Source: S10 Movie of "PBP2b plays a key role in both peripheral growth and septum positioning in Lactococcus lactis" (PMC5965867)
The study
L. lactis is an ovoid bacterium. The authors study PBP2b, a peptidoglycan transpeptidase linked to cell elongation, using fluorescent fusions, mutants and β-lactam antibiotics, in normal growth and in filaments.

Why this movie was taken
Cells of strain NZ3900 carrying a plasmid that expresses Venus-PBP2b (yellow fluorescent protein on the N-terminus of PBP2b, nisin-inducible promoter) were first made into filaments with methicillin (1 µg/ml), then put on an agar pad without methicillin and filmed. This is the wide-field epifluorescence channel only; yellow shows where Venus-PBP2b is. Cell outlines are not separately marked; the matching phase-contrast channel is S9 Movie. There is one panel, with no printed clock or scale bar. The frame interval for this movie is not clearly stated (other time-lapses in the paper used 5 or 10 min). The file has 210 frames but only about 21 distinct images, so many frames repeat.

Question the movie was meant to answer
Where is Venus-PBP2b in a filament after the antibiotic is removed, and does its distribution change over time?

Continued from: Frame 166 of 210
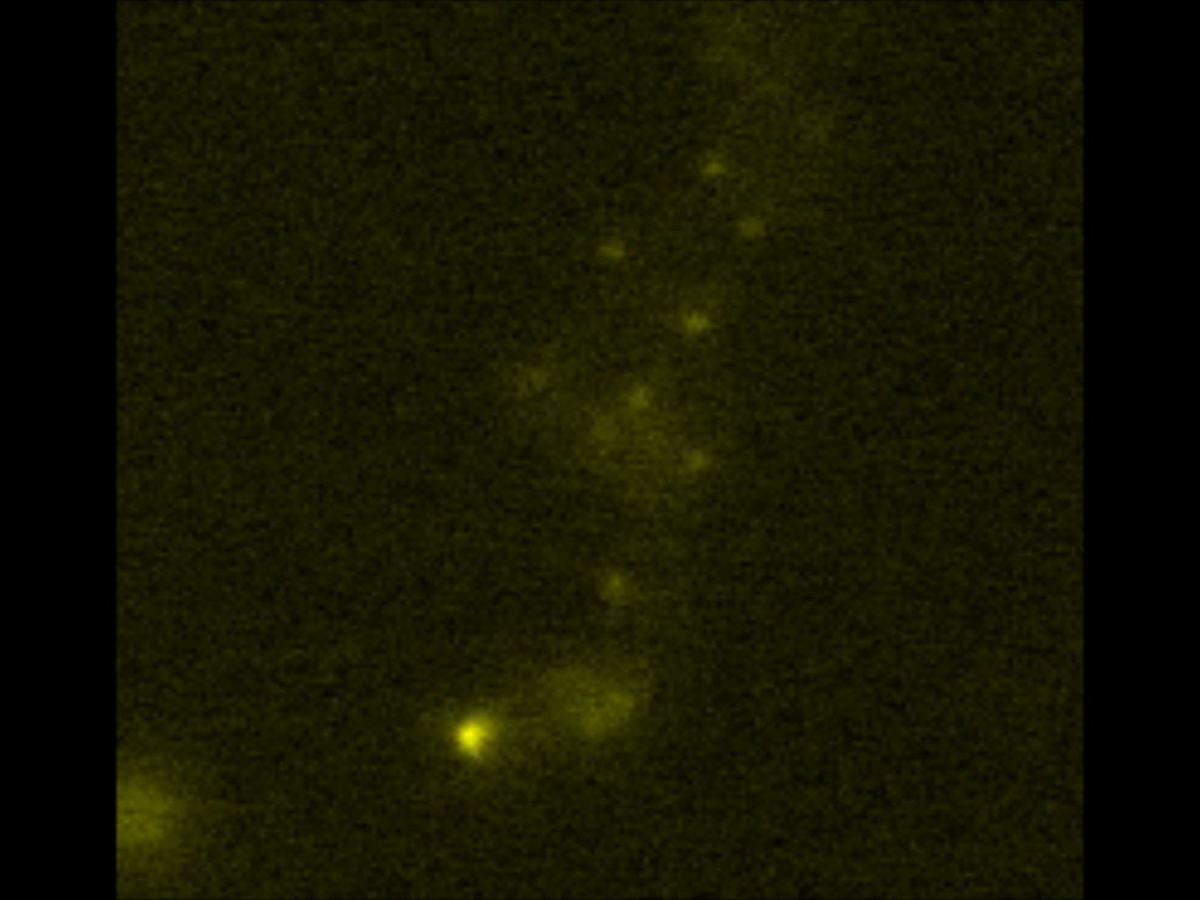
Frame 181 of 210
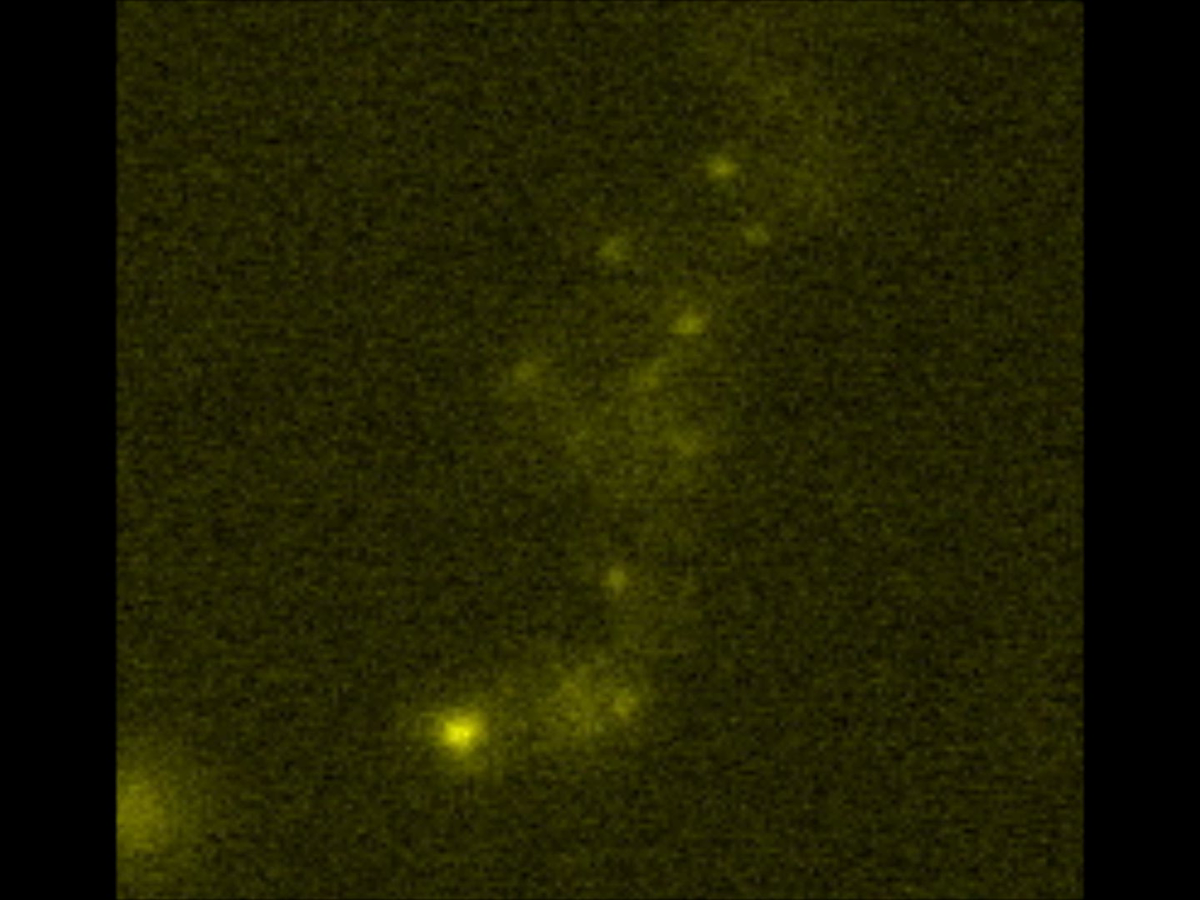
The cell between the fold and the bend keeps its midway Venus-PBP2b site. The compact wall spot stays while cells and background brighten and the picture gets noisier. This strengthens the case for real recruitment rather than a moment of sharp focus, but without a clear opposite edge it is not yet a proven ring. Side-wall insertion may continue nearby, as the spot sits about 6% farther from the terminal clump.

At the fold, the distinct inner edge has shifted away from the terminal clump, toward the next ring out. The matching phase movie (S9) shows the rounded lobe turning alongside its neighbour, and this edge stays about one ring's width from the flanking ring's outer edge. So it still belongs to the flanking ring, which rotates with the lobe. Its distance to the outward-pushed spot is now too wide for one ring; that spot instead keeps a faint partner across its own cell. The lobe is linked to its sister by a narrowing neck close to the flanking ring, so division there is advancing.

The terminal daughter also begins to pinch in S9, close to the blurred Venus-PBP2b patch. A small focus reappears within that patch, so PBP2b probably never left this future division site. The outer pairs keep their spacing.

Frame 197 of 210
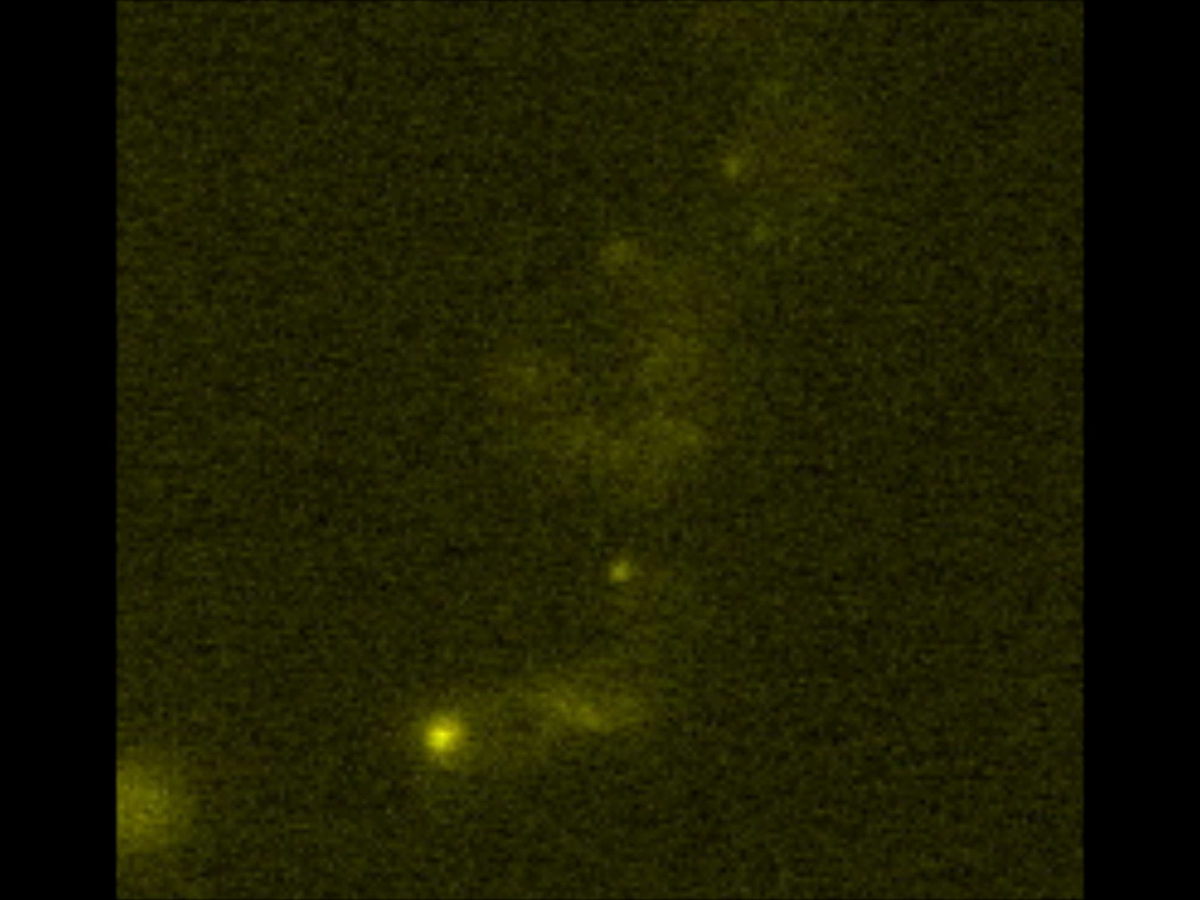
The terminal daughter lengthens most and is now dividing. The bright Venus-PBP2b clump at its old pole moves outward and is about 10% farther from the midway wall spot, while that spot's distance to the flanking ring grows only about 5%. In the matching phase movie (S9) the terminal cell narrows sharply, with its neck closing to a little over half its width one image earlier. Side-wall insertion plus separation of the two new daughters would push the clump outward this way.

In the terminal daughter, Venus-PBP2b resolves from a broad patch into an oblique streak that reaches the new neck. So this younger site, first seen as a focus beside the bend, probably served the growth zone of this division, although the streak is too blurred to be called a ring. The midway spot is slightly sharper and lies beside the waist of the next cell, which has also narrowed by about a third. That site persists, still without a clear opposite edge.

At the fold and in the ring beyond it, wall spots blur together, while S9 shows the rounded lobe nearly pinched off. The outermost pair dims too but keeps its spacing. Softer focus could explain the fading, so it shows no PBP2b loss, and these spots do not report the constrictions that the outline shows.

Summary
*L. lactis* inserts new peptidoglycan at rings across the cell. PBP2b, a transpeptidase, probably crosslinks the side wall made there, while division enzymes build the septum. Methicillin probably blocked septation more than elongation, leaving a filament with several growth sites.

At frame 1, Venus-PBP2b marks two clear bands and several smaller sites. By frame 46 those two bands are about a third farther apart, as axial wall insertion would cause, and new sites flank them. The matching phase movie (S9) shows that division resumes: shallow pinches form at the old bands by frame 16, and by 46 the neck at one of them has closed to about 40%. That band is lost by 76 and its flanking sites persist. The cells then pivot and slide past each other, which makes the bend and the "fold". The stretch from the flanking ring to the terminal clump lengthens by about 40% from frame 46 to 136, although pivoting contributes. A wall spot near the waist of one cell condenses by 166 and persists to 197. Second-round constrictions form at or beside younger sites between 106 and 197.

The file holds 14 distinct images of 15 frames each. At the paper's other intervals, the movie would cover roughly 65–130 minutes, but this is unconfirmed.

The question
Venus-PBP2b sits at repeated bands or paired wall spots along the filament, over a weaker dispersed signal, with a bright clump at one old pole. Its distribution changes: sites move apart (1–46), new sites appear beside old ones (faint by 16–31, clear at 46), crossing bands are lost as their necks close (46–76, and 106–121 for an outer band), and a midway spot sharpens (136–166) and persists (197).

The movie answers the question well for the early frames. Multiple sites and redistribution are clear, and S9 shows that the old bands lie at the division sites. Whether later spots are complete rings, whether the midway spot is new or an old weak site, and whether enzyme moved from old to new sites are unclear because focus and signal decline. With only this filament, it cannot show how typical this is.

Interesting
First, new sites arise at similar distances on either side of an old band while its constriction is still incomplete. In pneumococcus, FtsZ rings move out from the septum with MapZ early in division (PMC6386697); something similar may guide PBP2b here. I am confident of the pattern, not the cause. Co-imaging FtsZ and depleting a MapZ-like marker would test it.

Second, the terminal clump lasts throughout and stays at the old pole while the cell behind it grows and divides elsewhere. It may be overexpressed, inactive fusion. Confidence is high for persistence, low for inactivity. FRAP, fluorescent D-amino acid labelling and near-native expression would distinguish this from an active site.

Third, wall-spot pairs keep their spacing even where the S9 outline narrows beside them, as at the flanking ring (151–197). PBP2b may stay at the outer wall while the septal enzymes move inward; in pneumococcus PBP2b lies outside the PBP2x ring (PMC6386697). Image registration and blur limit this, so confidence is low. Super-resolution imaging of PBP2b with PBP2x would test it.

